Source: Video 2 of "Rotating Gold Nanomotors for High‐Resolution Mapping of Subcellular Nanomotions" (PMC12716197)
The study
The authors hold a single gold nanorod (about 164 × 98 nm) in a circularly polarized 785 nm laser trap, which also spins it, and place it against the surface of living HMEC-1 human microvascular endothelial cells. Changes in rotation frequency are converted into height changes; a camera follows sideways position.

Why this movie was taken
It accompanies in-plane tracking of a nanorod at three sites on one unlabelled living cell: one over the nucleus (N1) and two perinuclear (P1, nearer the nucleus, and P2, farther out). The video has no separate description; by order it may be P1, but this is unsure. Single panel, greyscale dark-field camera view: brightness is scattered light, no fluorescence. The paper says nanorods appear as bright scattering points against the cell. The rotation (kilohertz) is far too fast for the camera. The tracking recordings are given as 1000 frames at 5 fps (about 200 s), matching this file's frame count; about half the frames are repeats. No clock or scale bar.

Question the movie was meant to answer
Does the nanorod's in-plane position change during measurement at this site, and if so how?

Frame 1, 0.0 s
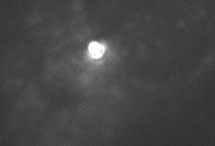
A living human microvascular endothelial cell is being probed at its surface by a single gold nanorod, held and spun by a laser trap. In adherent endothelial cells generally, the plasma membrane carries a sugar-rich glycocalyx outside and is tied to a thin, contractile actin-myosin cortex beneath. Thermal bending, cortical turnover, motor activity and traffic of organelles below keep this surface moving by nanometres. Closer to the nucleus, the surface also overlies crowded organelles and may feel the stiff nucleus. The rod reports height because drag, and so its spin rate, changes with its distance from the membrane. Sideways, the trap pulls it toward the beam centre, while adhesion to glycocalyx or membrane proteins could hold it to the cell or drag it along. The experiment asks which prevails over about 200 s.

At the start, the rod is a compact, saturated scatterer, far larger on camera than its 164 nm length, so its orientation cannot be read. The cell around it scatters weakly as diffuse patches and faint streaks, probably out-of-focus organelles and perhaps fibres or membrane folds. No nuclear outline is clear, so a perinuclear site is plausible but unconfirmed. One frame cannot show whether the rod is free in the trap or attached.

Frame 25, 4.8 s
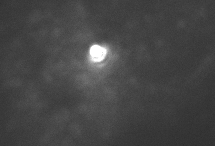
The nanorod is wandering sideways against the cell rather than sitting fixed. It first jitters by small back-and-forth steps, then makes its largest step between 4.0 and 4.8 s, ending about a fifth of its image width from where it began. The faint streak and the isolated scatterer farther out stay nearly in place, so the cell or stage has not simply drifted.

A trapped rod is always jostled by thermal collisions, which the optical restoring force opposes, and that probably explains the jitter. The late step could be a larger thermal excursion, a brief tug or release by glycocalyx or membrane proteins, or a push from the surface beneath. Whether the rod returns will help separate these: return favours the trap, while a held offset would favour attachment or a shifted trap. Within the cell, faint granular scatterers change in distinctness, consistent with organelles jostling or moving through focus, but none can be linked to the rod's step.

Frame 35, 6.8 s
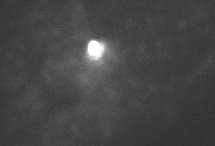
The nanorod is still moving against the cell surface, now probably in height or tilt as well as sideways. It barely shifts until about 5.2 s, creeps by roughly a sixth of its image width through 6.2 s, and by 6.8 s its ringed, structured image has become compact and solid. The isolated scatterer farther out stays in place and the surrounding cell is not obviously refocused, so a change in the rod itself is more likely than stage or focus drift. The last part of the sideways shift may only reflect the new image shape.

Because the position at 4.8 s was not held, rigid anchoring to a motionless point looks less likely. The membrane and cortex may have lifted or lowered the rod, or a weak glycocalyx contact may have let go and allowed the trap to resettle it. Thermal motion in the trap could also do this. The spin rate, not shown here, would test for a height change.

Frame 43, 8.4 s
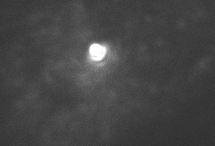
The nanorod has regained its ringed image, so the height or tilt change suggested at 6.8 s was brief rather than a lasting new position. Inner structure starts to reappear by 7.0 s, and a faint outer arc is clear by 7.6 s. This favours a short excursion or reorientation in the trap, though a transient push from the membrane could look the same.

Sideways, the rod moves about a sixth of its image width after 7.0 s, mostly by 7.6 s, then creeps the same way to 8.4 s. The isolated scatterer farther out holds its place, so the rod is moving relative to the cell. Such one-way motion could mean the cortex or glycocalyx is carrying a loosely held rod, but slow wandering of the trap remains possible.

Far from the rod, the faint streak gives way between 7.8 and 8.4 s to a more compact patch, perhaps an organelle moving or changing focus. Nothing connects it to the rod's motion.

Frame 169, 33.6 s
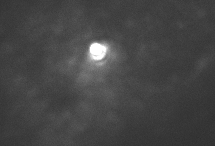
The nanorod now keeps to nearly one place while the cell beneath it keeps rearranging. From 8.4 to 33.6 s its sampled positions stay within about a tenth of its image width, with a small shift by 12.6 s that is partly reversed afterward, and its ringed image persists, so no lasting height or tilt change is evident. Brief excursions between samples could be missed.

The one-way creep seen before 8.4 s did not continue, which weakens the idea that steady cortical or glycocalyx movement was carrying the rod. Confinement by the trap is the simplest explanation, but attachment to a quiet patch of surface would look similar.

Near the rod, a diffuse scatterer becomes more distinct at 16.8 to 25.2 s, then blurs again, while another faint patch appears beside it by 33.6 s. These are probably organelles moving through focus or regrouping. The rod does not visibly follow them, so this internal traffic is not strongly coupled to its sideways position.

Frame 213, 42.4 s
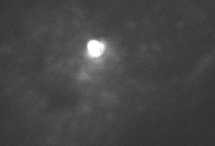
The nanorod has left its quiet position in one abrupt excursion and again probably changed height or tilt. Through 42.0 s it only jitters around one mean, mostly by less than a tenth of its image width. By 42.4 s, one 0.4 s interval later, it lies about a fifth of a width away, displaced toward the same side as at 6.8 s, and its ringed image and outer arc have given way to a compact, solid spot. A weaker loss of ring structure at 36.8 s reversed within 0.4 s. The surrounding organelle field does not jump with the rod, so stage motion is excluded.

The linked change in position and image suggests a three-dimensional excursion: the membrane may have pushed the rod, or a weak glycocalyx contact may have released it. A thermal excursion in the trap could do the same. The repeated direction hints at one softer side to its confinement, or at a height change seen obliquely.

Meanwhile a patch beside the rod, probably clustered organelles, sharpens from about 38 s, before the rod's step. The distant streak lengthens again, so its earlier compaction was reversible, perhaps a fibre or membrane fold moving through focus.

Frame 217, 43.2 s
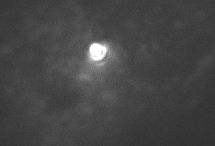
The nanorod has come back from its second excursion in height or tilt. It moves sideways by about a fifth of its image width, nearly all before 42.8 s, while its inner structure and outer arc are only starting to reappear. The arc is sharp again by 43.2 s with little further sideways shift. The surrounding organelle field stays put, so this is again motion relative to the cell. The pattern resembles the recovery after 6.8 s, which makes lasting attachment in a displaced position less likely.

A small particle in a trap in water generally relaxes within milliseconds, and the rod's position is restored within a single 0.4 s camera interval, so the return itself is not resolved. The outer arc lags by one more interval, but it also softens at other moments without an excursion, so this lag is weak evidence of a slow recovery. A thermal excursion, a short membrane push, or a glycocalyx contact that let go all remain possible, as do shifts of the trap itself.

The nearby organelle patch loses some definition and shifts slightly, much less than the rod, so a shared push from below is not established.

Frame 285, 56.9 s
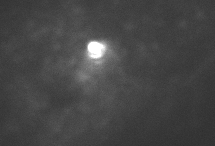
The nanorod stays loosely confined over the surface of the endothelial cell, jittering quickly around a mean that shifts only slightly. Most 0.4 s steps are under a tenth of its image width and show no memory of the previous one, as expected of thermal motion in a trap. Underneath this, the mean moves by about a twentieth of a width between 45 and 52 s and holds there. A yielding glycocalyx contact, slow membrane movement or trap drift could cause that small shift.

The rod's outer arc blurs at 46.4 s and returns by 46.8 s, weakens again near 51 s, and fades at 56.9 s. Each time the rod lies toward the same side as in the excursions at 6.8 and 42.4 s, so these are probably milder height or tilt changes of the same kind.

The isolated scatterer I used as a fixed reference moves away from the rod, mostly before 47.8 s, so it is a mobile object, probably an organelle. The patch beside the rod stays nearly in place as it broadens, still arguing against stage drift. Farther out, the streak fades and another scatterer appears, consistent with traffic through focus that the rod does not follow.

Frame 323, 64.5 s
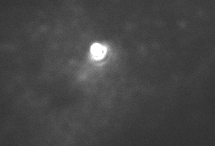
The nanorod keeps being displaced in height or tilt every second or two, so the excursions at 6.8 and 42.4 s now look like the larger members of a continuing series rather than rare release events. Its outer arc is clear from 57.3 s, is lost at 59.3 s with almost no sideways movement, and is back by 59.7 s. It is lost again at 60.9 s, when the rod lies about a tenth of its image width to one side, and once more at 61.7 s, recovering within 0.4 s each time. It softens at 63.3 to 63.7 s and is clear at 64.5 s. These are separate flickers rather than one slow cycle, and only some carry a sideways step. Brief glycocalyx contacts, quick membrane bumps or thermal motion in a soft trap could drive them; trap or focus fluctuations could contribute.

Sideways, the rod otherwise jitters around one mean, which suits loose confinement better than firm attachment.

The organelle patch and a far scatterer hold their places, arguing against stage drift. A small scatterer emerges near the rod from 60.7 s, probably an organelle entering focus, with no clear link to the rod's motion.

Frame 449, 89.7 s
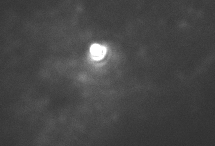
The nanorod passes from an agitated spell to a quiet one while staying over one small patch of cell surface. From 64.5 to about 73 s it swings by up to about a sixth of its image width within 0.4 s, as at 65.7 to 66.1 s, and its outer arc drops out repeatedly, at 64.9, 66.9, 68.1, 70.5 and 72.5 s, recovering by the next distinct frame each time. After about 73 s its jitter shrinks by about half, and the arc only dims briefly near 81 and 84 s.

Thermal motion in an unchanging trap should jitter evenly, so something around the rod probably changed: the surface may have calmed or sat closer, adding drag, or a soft glycocalyx contact may have steadied the rod. A change in trap power or position could do the same. The mean position hardly moves, so there is no sign of a cortex steadily carrying an attached rod.

Beneath, the organelle patch repeatedly spreads and becomes compact again, and the small scatterer near the rod is distinct around 77 s before blurring. Organelles probably jostle through focus there, without visibly dragging the rod.

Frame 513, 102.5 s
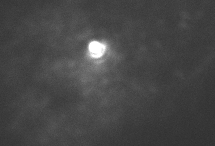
The nanorod stays loosely confined over the endothelial cell, quiet at first and livelier toward the end. Until about 97 s it jitters by a few hundredths of its image width around one mean. Isolated displacements of nearly a tenth of a width then appear, to one side at 98.1 s and to the other at 102.5 s, the first gone by the next distinct frame. The organelle field around it does not jump with it. Displacements that reverse this fast argue against steady cortical carriage; thermal motion in a softened trap, brief glycocalyx contacts or local membrane bumps could produce them.

The rod's outer arc softens at 99.7 to 100.1 s while its position barely changes, then sharpens by 100.5 s. A small height or tilt change can therefore occur without a clear sideways move.

Beneath, the organelle patch is compact until about 98.5 s and has faded into its surroundings by about 101 s, as the rod's jitter rises. Its organelles probably dispersed or left focus. The coincidence could mean that the surface above became freer to move, but one occurrence does not establish a link.

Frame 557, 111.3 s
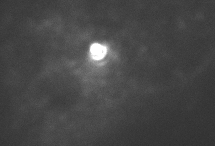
The nanorod keeps yielding and recovering against the endothelial surface without settling in a new place. Its outer arc is lost at 103.3 s, and over the next 0.8 s the rod lies up to about an eighth of its image width off its mean, returning by 104.5 s. Smaller displacements follow, the clearest at 109.3 s, again gone within 0.8 s. These returns suit a soft restoring force better than rigid attachment, although an elastic glycocalyx tether could supply that force as well as the trap.

Height or tilt probably changes too: the rod's image is solid with its outer arc blurred at 105.7 s, but the side notch and arc are back by 106.9 s. At 103.3 s the arc fails while the rod is only slightly displaced, and it is already back at 103.7 s when the displacement is largest, so the two motions are related but not locked together.

Among the far scatterers, one of a close pair fades or merges while the remainder shifts slightly, in a direction the rod does not share, which argues against stage drift. These are probably organelles rearranging or crossing focus, with no visible pull on the rod.

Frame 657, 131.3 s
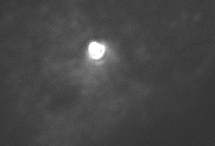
The nanorod makes a sharp excursion, then sits unusually still in a slightly new place before becoming restless again. At 111.7 s its ring structure is lost, its image elongates and it lies about an eighth of its image width off, toward the same side as earlier excursions; by 112.1 s the ring is back. The mean then stays about a twentieth of a width from where it was before, with very little jitter, until about 124 s, broken by one distorted image at 120.5 s. After 125 s the jitter roughly doubles, the arc is lost at 128.1 s, and the mean moves back.

A soft glycocalyx contact made during the excursion could have held the rod and later let go, which would explain both the offset and the stillness. A change in trap position or strength would look the same. The organelle field shifts slightly in the direction of the return, so slow stage drift could account for part of it.

Around the rod, diffuse scatterers lose contrast, and the isolated far scatterer moves and fades by 131 s. These are probably organelles dispersing or leaving focus, with no visible pull on the rod.

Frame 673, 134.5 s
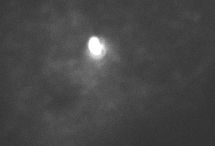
The nanorod makes another abrupt excursion in height or tilt after holding its new position for about two seconds. Through 133.5 s it keeps its side notch and outer arc and creeps by only about a twentieth of its image width. By 134.5 s both features are gone, leaving a solid, narrower oval shifted by up to a quarter of a width, although the changed shape may exaggerate that shift. The far scatterer barely moves, so stage drift is unlikely.

The quiet hold followed by a sudden change fits a weak glycocalyx contact letting go or a quick membrane push; a trap or focus fluctuation also remains possible. The oval is not the rod's outline, which is too small to resolve. Because fast spinning averages the scatter, the asymmetry probably reflects a tilted rod or optical aberration away from focus; interrupted rotation is possible, but only the spin signal could test it.

Nearby organelles change contrast slightly, without matching the rod's jump.

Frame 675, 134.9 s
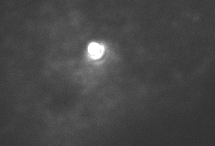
The nanorod recovers within 0.4 s, so its jump at 134.5 s was a brief excursion and not the start of a new resting state. The solid oval becomes round again, with the side notch and outer arc restored, while the rod shifts sideways by about a quarter of its image width. The far scatterer and surrounding organelle patches stay in place, so neither the stage nor the whole focal plane moved.

A glycocalyx contact letting go should have left the rod settled elsewhere, so this rapid recovery weakens the release I suggested at 134.5 s. A short membrane push or a temporary snag, followed by restoring pull from the trap or an elastic tether, fits better. The camera is too slow to resolve the return, so a thermal or trap fluctuation remains possible. Because the oval was elongated roughly along the shift, movement during the exposure may also have contributed to its shape, besides tilt or defocus.

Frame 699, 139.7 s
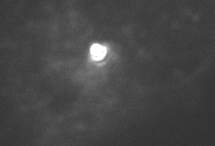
The nanorod goes through a cycle of height or tilt change lasting about two seconds, set among quick sideways swings. It first jumps about a sixth of its image width at 135.3 s and is back by 135.7 s. Its side notch is clear at 136.1 s, gone by 136.5 s and not fully back until 138.9 s. Its outer arc is blurred only at 137.3 s, when the image is most solid, and is largely back by 137.7 s. During the cycle its position varies by less than a tenth of a width. It then shifts about a sixth of a width between 138.9 and 139.7 s with the arc intact. The far organelle field stays put, so stage drift is unlikely.

A notch change spread over about two seconds is far slower than free relaxation in a trap. Slow bending of the membrane and cortex, or a yielding glycocalyx contact, could produce it, though trap or focus drift could match it and the deepest change lasts only one frame. Together with the 0.4 s recovery earlier, it suggests that more than one process may act on the rod, but weakly.

A faint scatterer, probably an organelle, emerges well away from the rod without visibly affecting it.

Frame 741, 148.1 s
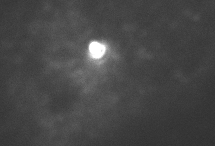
The nanorod stays loosely confined over the endothelial cell, jumping to and fro around a steady mean, with a possible new height or tilt change only at the end. It swings by about a sixth of its image width between 140.1 and 140.5 s and is displaced again by about a tenth at 144.5 s, each gone by the next distinct frame. The mean does not move, so nothing here suggests cortical carriage; these quick reversals fit thermal motion in a soft trap, perhaps with brief glycocalyx contacts adding to it. The rod has been more restless since about 125 s than in the quiet spell before, so its surroundings or the trap probably still hold it less tightly.

By 148.1 s the outer arc has blurred and the side notch has shrunk, perhaps as the membrane pushed or tilted the rod. However, organelle patches beneath it and scatterers farther out have become more distinct, some since about 145 s. Organelles may simply be regrouping, but sharpening at several sites means a slight shared focus shift could contribute to the rod's altered image.

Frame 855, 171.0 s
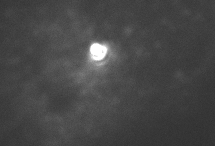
The nanorod gradually calms and its mean position creeps by about a twentieth of its image width, mostly after 160 s. Fast jitter hides this at any single moment, and it shrinks after about 165 s, as in the quiet spell near 112 to 124 s. One larger displacement, about a tenth of a width at 164.2 s, is gone by the next distinct frame. The surrounding organelle field drifts slightly the opposite way along the main axis of the creep, so stage drift does not explain it. A soft glycocalyx contact or slow cortical movement could shift and steady a loosely held rod; a slow trap change would look the same.

The outer arc and side notch are back by 152.0 s, while several organelle scatterers remain about as distinct as before, which weakens the shared focus shift I suggested at 148.1 s. The arc is lost or blurred for single moments at 157.8, 159.0, 160.2 and 165.4 s and recovers within 0.4 s each time, so brief height or tilt changes continue.

A diffuse patch near the rod becomes a compact scatterer by 171.0 s, probably an organelle entering focus, with no visible pull on the rod.

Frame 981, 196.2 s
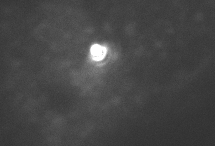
The nanorod stays loosely confined over one small patch of endothelial surface while its mean position edges a little farther. It holds one mean until about 181 s and varies slightly. After a brief displacement of about a tenth of its image width at 186.6 s, it settles about a twentieth of a width from where it had just been, and it is still there at 196.2 s. The organelle field does not jump with it. A contact with the glycocalyx that gave way or re-formed could leave such a small offset, as could a shift of the trap.

The outer arc is lost or blurred at 178.6, 182.6, 189.0, 194.2 and 195.0 s and returns by the next distinct frame each time. Small height or tilt changes therefore continue, mostly with little sideways motion.

The cell beneath stays active. A far scatterer has dispersed by about 178 s; the compact one that appeared by 171.0 s fades and returns broader; and faint new ones emerge near the rod by 196.2 s. These are probably organelles crossing focus, and the rod does not follow them.

Over the recording so far, the rod's position has changed through fast jitter, brief excursions and mean shifts of no more than about a tenth of its image width.

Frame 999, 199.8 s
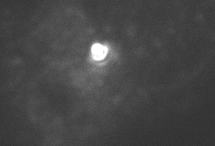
The nanorod goes through one more brief cycle of height or tilt change, with a small sideways shift that reverses. It stays within about a twentieth of its image width until 198.0 s. Its inner structure fills in and its outer arc blurs at 198.2 s, before it has moved much; by 198.6 s it has shifted about a tenth of a width. The arc is recovering by 199.4 s, and the inner gap and position are restored by 199.8 s. The far scatterers stay in place, so stage drift is unlikely.

Most earlier losses of the arc were over within 0.4 s, but this one spans about a second. Slow membrane bending or a yielding glycocalyx contact could hold the rod that long, with the trap or an elastic tether then pulling it back; trap or focus fluctuations remain possible.

Beneath, organelle scatterers only change contrast slightly. The recording ends with the rod still loosely confined and no sign of firm attachment or long transport.

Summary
A spinning gold nanorod, held by a laser trap, touches the glycocalyx and membrane of a living endothelial cell, whose contractile cortex and moving organelles lie beneath. The trap pulls the rod toward the beam centre while thermal motion, surface movement and possible weak contacts displace it. Over about 200 s the rod stayed loosely confined. It jittered by about a twentieth of its image width, mostly without memory from one distinct camera frame (0.4 s) to the next, as expected of thermal motion in a trap. This jitter was uneven: quiet spells, such as 73–97 and 112–124 s, alternated with restless ones, such as 64–73 and 125–145 s. Rarer excursions, at 6.8, 42.4, 111.7 and 134.5 s, displaced the rod by up to about a quarter of a width while its ringed image became solid or elongated, probably through height or tilt changes. Milder losses of the ring recurred throughout, nearly all gone within 0.4 s and mostly with the rod toward the same side. Organelles below kept regrouping or crossing focus without visibly dragging the rod.

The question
Yes, the in-plane position changes, in three ways: fast jitter of about 0.04 image widths (standard deviation) along each axis; brief excursions that reverse; and slow wandering of the mean, whose five-second averages stay within about a tenth of a width along each axis. The rod ends about a tenth of a width from its mean near 130–145 s, but only about a twentieth from its mean in the first seconds, so there is no long transport. The organelle field does not jump with the rod during excursions, which excludes stage shake. It does drift slowly by about a tenth of a width, largely opposite to the rod's late shift. Without a scale bar I cannot give nanometres, and saturation limits precision. The frames cannot separate trap wandering from a loose surface tether, or confirm that this is P1.

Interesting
1. The restlessness comes and goes more than chance would give. After the excursion at 111.7 s the rod sat still and slightly offset for about 12 s, as if briefly held. A soft glycocalyx contact could do this; so could trap changes. I am confident of the uneven jitter, not of its cause. Compare spin rate in quiet and restless spells, and repeat after heparinase, which about halves glycocalyx thickness on rat aortic endothelium (PMC3835794), with a trapped rod away from cells as control.

2. Excursions favour one side and usually go with loss of the ring. Two companion recordings from the study also show rare excursions of similar or larger size, nearly all lasting one distinct frame, so this behaviour need not be special to this site. A softer trap axis, a tilted beam or membrane bumps are possible. Confidence in the pattern is moderate. Record faster, with spin rate, and rotate the trap relative to the cell.

3. A weakly scattering area a few image widths from the rod stays in place throughout while surrounding organelles rearrange. It could be organelle-poor cytoplasm, a thin region or part of the nucleus. Confidence in its persistence is good, in its identity low. Stain nucleus, mitochondria and lysosomes, and repeat with microtubules depolymerised to test whether organelle traffic needs them.

